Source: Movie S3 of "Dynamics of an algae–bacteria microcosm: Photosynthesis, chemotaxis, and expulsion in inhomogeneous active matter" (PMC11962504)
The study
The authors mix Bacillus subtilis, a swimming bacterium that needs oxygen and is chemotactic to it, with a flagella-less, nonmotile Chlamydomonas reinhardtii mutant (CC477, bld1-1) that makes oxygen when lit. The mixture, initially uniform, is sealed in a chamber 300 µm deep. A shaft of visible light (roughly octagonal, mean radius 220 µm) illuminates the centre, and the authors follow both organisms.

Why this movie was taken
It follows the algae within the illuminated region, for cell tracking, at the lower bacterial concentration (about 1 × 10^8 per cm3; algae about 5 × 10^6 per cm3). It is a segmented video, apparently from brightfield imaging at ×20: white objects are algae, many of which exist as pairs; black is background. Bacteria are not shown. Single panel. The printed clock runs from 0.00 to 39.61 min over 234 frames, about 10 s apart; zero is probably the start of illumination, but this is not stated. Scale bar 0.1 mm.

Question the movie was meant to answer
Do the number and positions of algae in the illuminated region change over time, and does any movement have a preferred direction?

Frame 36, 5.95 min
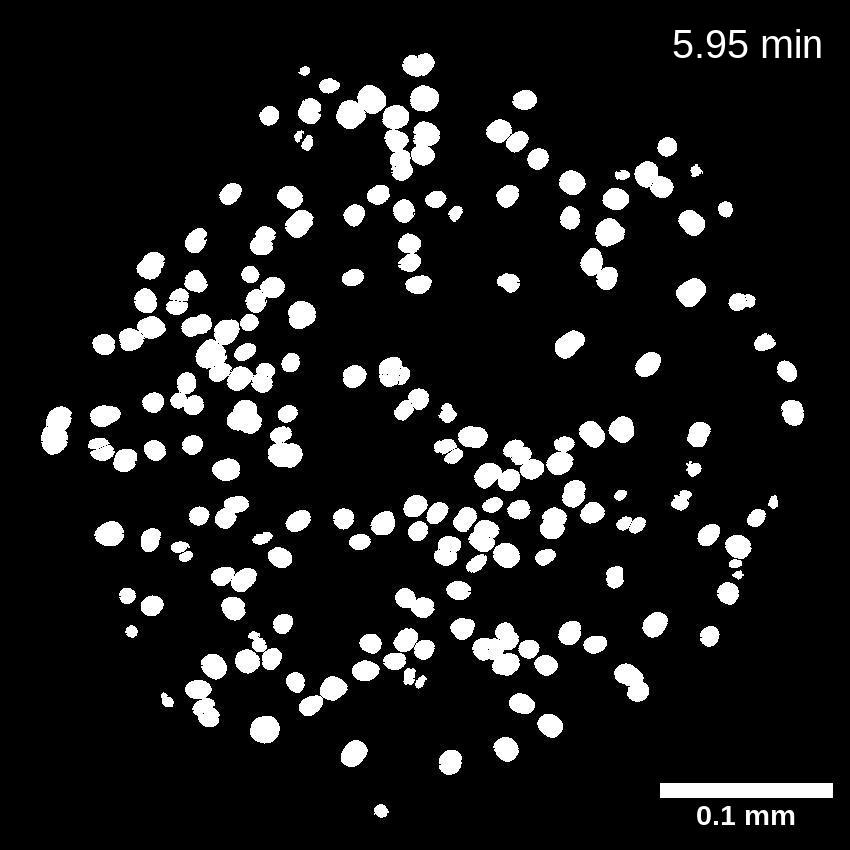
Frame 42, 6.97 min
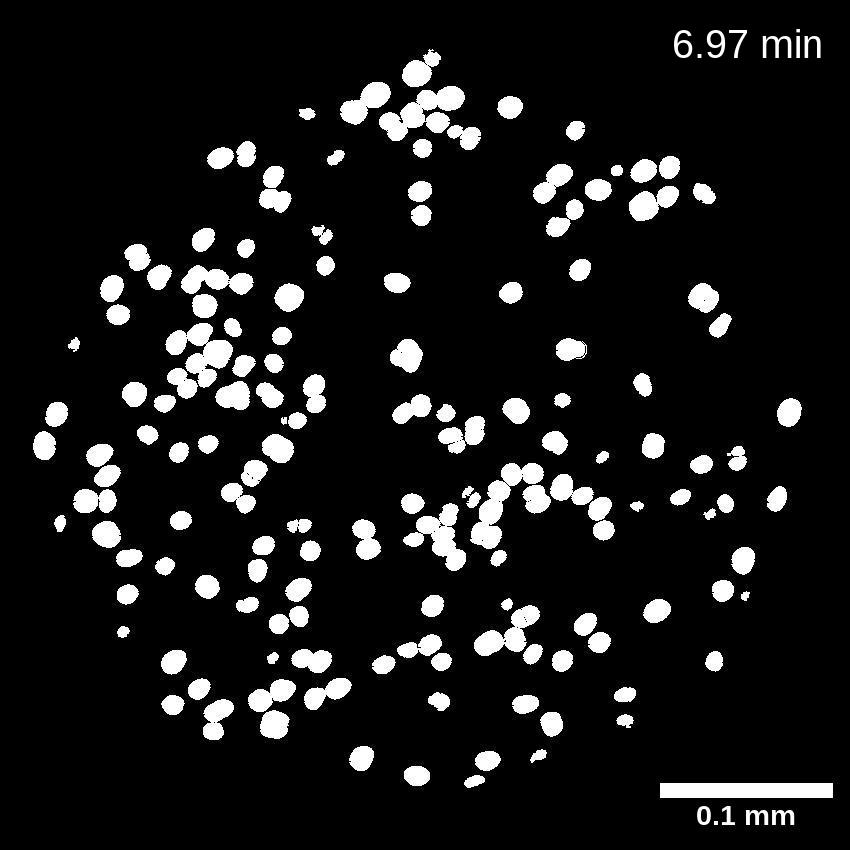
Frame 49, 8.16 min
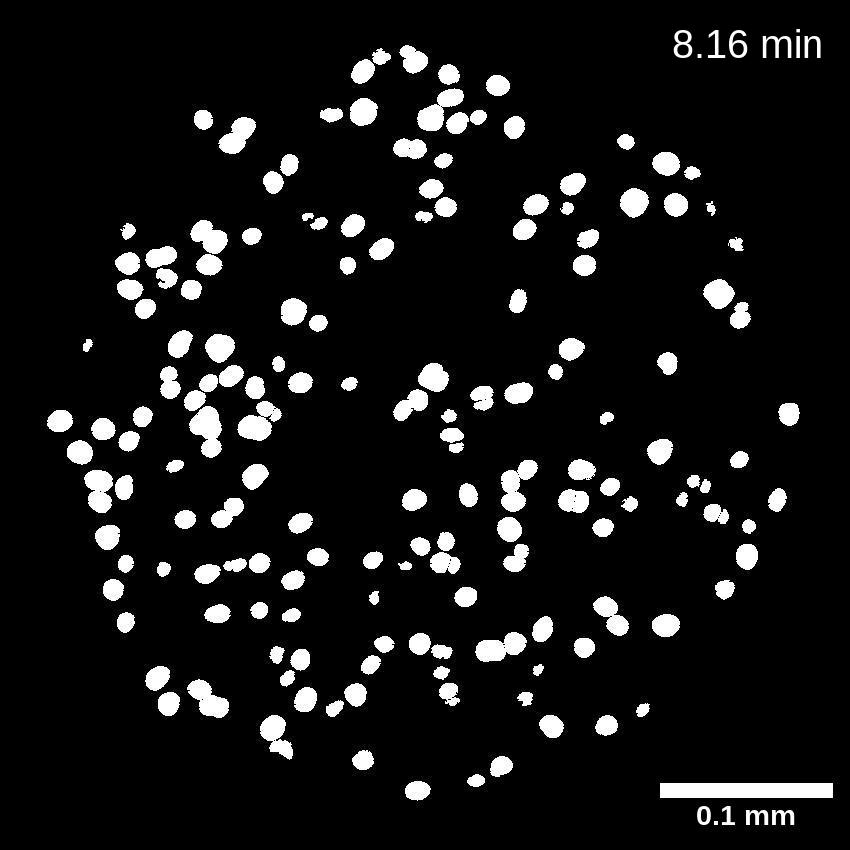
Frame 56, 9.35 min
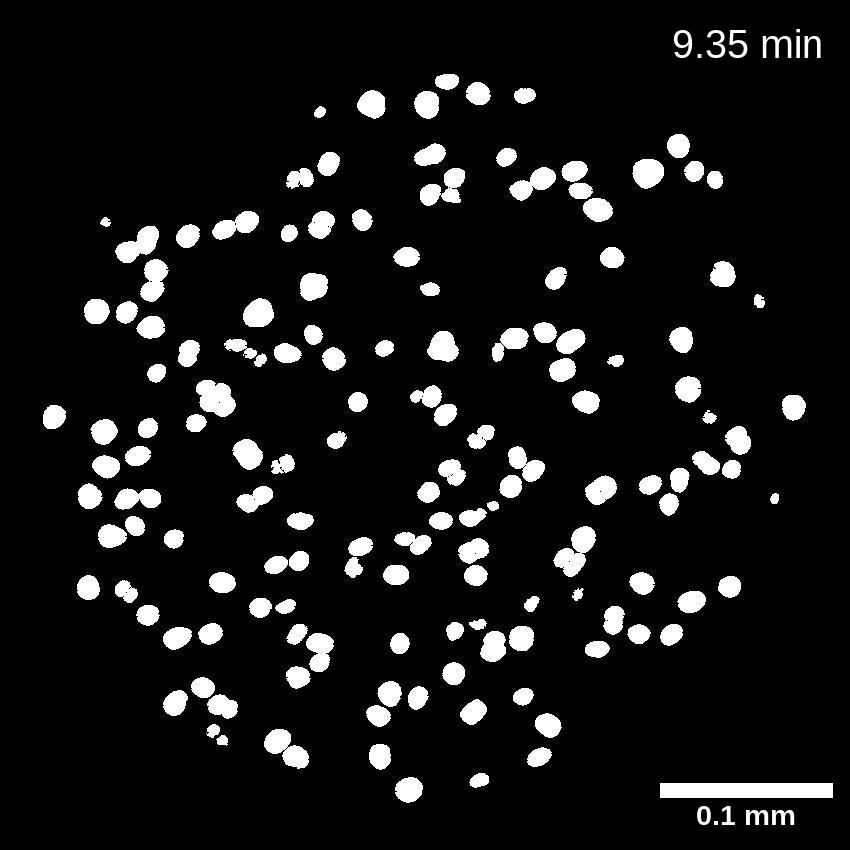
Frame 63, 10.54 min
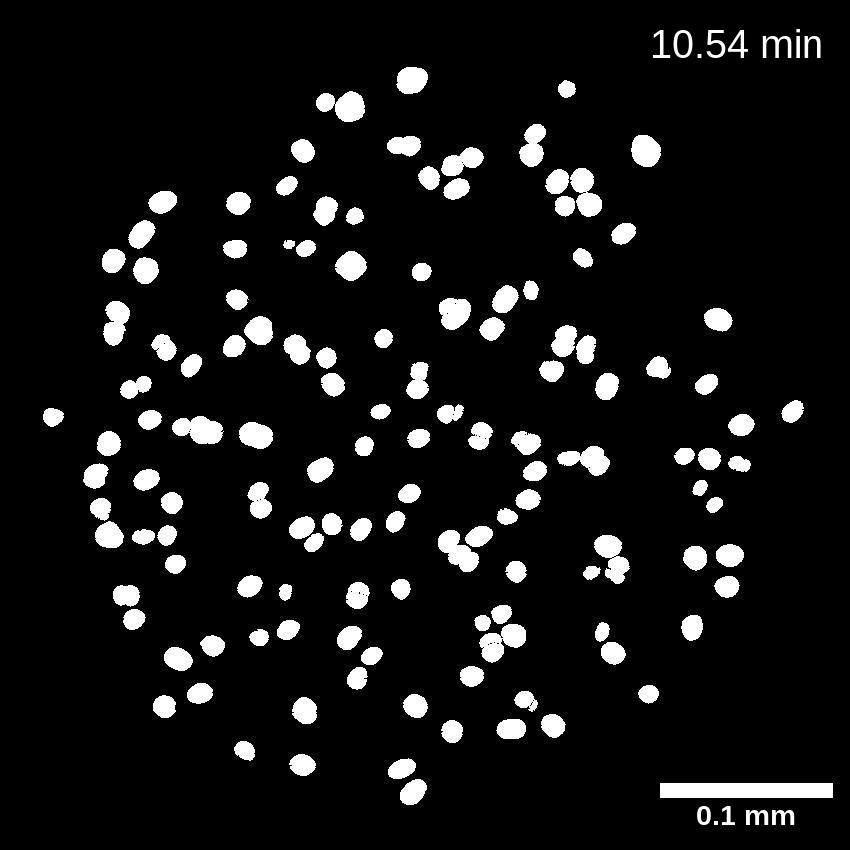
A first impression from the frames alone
Loss and mean outward drift of nonmotile algae rise and fall with the strength of stirring. Seen (measurements in my notes): wandering rises from about 9 to 15 µm per minute by 10-13 min and falls to about 8. Mean outward drift follows, from near zero to about 3 µm/min at 7-13 min, then about 1, then zero. Counts fall from about 200 to just over 90, fastest at 7-10.5 min. Known: swimming bacteria raise tracer diffusion. Inference: bacteria drawn by algal oxygen stir and disperse the algae that attracted them. Symmetric random stirring in uniform conditions gives no mean drift, so the drift suggests a gradient of activity, a bacterial pressure or a diverging flow. The three are not separated here.

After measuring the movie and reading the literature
Algae are carried outward, not merely stirred away
In one film of algae mixed with oxygen-seeking bacteria, the lit algae jiggle harder, slide outward and thin out, then calm down again; the jiggling measured is too weak and too even across the spot to empty it, so some separate outward push or slow flow, not yet identified, must do most of the work.

Immobile algae in a lit disc make oxygen, swimming bacteria gather, and the algae leave. The first reader said that algal wandering, outward drift and loss rise and fall together. In this one movie that holds. Wandering over a minute grows from 9 to 16 µm by 9-13 min and returns to 9. Drift is nil at first, 3.5±0.7 µm/min at 7-9 min, 2.5±0.7 at 9-13, 1.3±0.3 to 35 min, then nil. At 7-13 min 150 of 231 tracks and 7 of 8 octants go outward; before 7 min 97 of 188 and 3 of 8. After 13 min only 5 of 8 octants do, so the later drift is lopsided, though a smaller divergence survives removing translation. Algae fall from about 210 to 92, fastest near 8-10 min. Seven hidden breaks make the printed clock too short.

The algae leave sideways: inside 150 µm counts changed by -58 against 60 net outward crossings.

Does stirring disperse them? As stated, no. Simulated stirring at the measured strength removes 0-5% of the inner algae, or 16% if none return; 60% left. Nor does drift follow a gradient of stirring: inside the disc diffusivity is nearly even, falling by about a quarter at most at the rim, which is some 20 times too weak, while drift rises from about zero at the centre to 4 µm/min.

Cause and mechanism are untested here: bacteria are not shown. Bacteria as the agent is inference from the paper's no-bacteria control and from S1, where loss follows bacterial excess (rho 0.66); in S2 it does not.

The source paper already reports expulsion, enhanced diffusion, outward-biased steps and that diffusion is too slow, and fits a flux down the bacterial gradient. The core finding is therefore the paper's. All its figures, S1-S4 included, were opened; the time course, drift profile and crossings balance are not plotted.

The paper does not discuss gravity. Algae probably rest on the floor, and a bacterial cloud is heavier than water. A Stokes estimate with assumed cell size and density gives a floor outflow of 2-4 µm/min, zero at the centre, but plausible inputs span 1-12. A 2026 study shows such repulsion by swimming algae. Against it, drift fades faster than bacteria did in the paper's other run, S2 algae keep leaving after the inner excess has gone, and a rotation persists unexplained. I put bacterial push at about 50% and floor outflow at 35%; turning the chamber over would decide.

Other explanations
1) BACTERIAL PUSH (the paper's empirical flux -p a grad b), about 50% as main driver. For: published zeta, Dc and Fig. 3A slope give about 1.9 µm/min (my arithmetic). Against: p is fitted; the run-and-tumble motivation (speed and tumbling proportional to b) implies by my estimate a drift some 40 times smaller; with a nearly linear bacterial profile drift should be level from about 50 µm, whereas it is 1.7±0.9 at 50-100 and 4.1±0.7 at 100-150 µm, a difference of only about 2 errors.
2) WEIGHT-DRIVEN FLOOR OUTFLOW, about 35%. For: algae stay put in one focal plane without bacteria and about 210 were seen of 228 expected in the full column, so they probably lie on the floor. A Stokes calculation from Fig. 3A, with assumed cell volume 1.5-2.5 µm3 and excess density 80-100 kg/m3, gives 2-4 µm/min at 6.5 µm height, zero at the centre; across all heights 4-10 µm and volumes 1.5-4 µm3 tried, the range is 1.2-12, so agreement in size is weak evidence. Against: drift falls to about a third by 13-24 min while bacteria at 20 min remain high (Fig. 6, another run); S2 and Fig. S3 algae keep leaving when fluorescence is lower inside than outside; three octants move inward after 13 min; the rotation is unexplained.
3) STIRRING ALONE: <5%. 
4) VERTICAL LOSS OR SEGMENTATION: <3% inside 150 µm; may contribute at the rim (the 175-µm balance is poorer).
5) STAGE DRIFT: <3% at 7-13 min (divergence survives removal of translation); it may explain part of the later lopsidedness.
6) LIGHT OR HEAT ALONE: about 3%, excluded by Fig. S1.
7) Other flow (leak, stage rotation, surface flow): about 5-10%; the persistent rotation shows not all motion is explained.

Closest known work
PMC11962504 (source; opened, whole text): same expulsion, enhanced diffusion, outward bias. Left over: drift and stirring time courses, drift profile against D profile, crossings balance.
PMC13014229 (Small 2026; opened, passages): nearest for the flow reading. Dense beads on the floor of a 310-µm chamber are pushed away from a light-induced crowd of swimming algae by a convection roll with no threshold, at a few µm/min or less far from the core. Differs: algae not bacteria, crowd at a wall, 50-µm beads. Left over: applying it to bacteria drawn by the algae they then displace, which is untested.
PMC10344923 (Nat Commun 2023; opened, passages): nearest for the push reading. Light-patterned E. coli push a bead from the slow, crowded side toward the fast side. Differs: speed pattern, not chemotaxis.
Search abstracts only, not opened: PMC9145994 and PMC11509676 (enhanced tracer diffusion), PMC12806025 (bacterial bioconvection), PMC7054987 (activity gradient in oocytes).

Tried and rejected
Segmentation or vertical loss (inside 150 µm births and deaths cancel). Stage drift (divergence survives its removal). Tracker bias (synthetic control). Symmetric stirring, with or without lower D outside. Drift proportional to dD/dr. Large coherent swirls: displacement correlation is 0.34 or less beyond 15 µm and 0.2 or less beyond 25 µm. A hint that drift restarts weak after each recording break was post hoc and not pursued. Template matching found no sign that S3 and S1 are the same run, but only a few frames were tried.

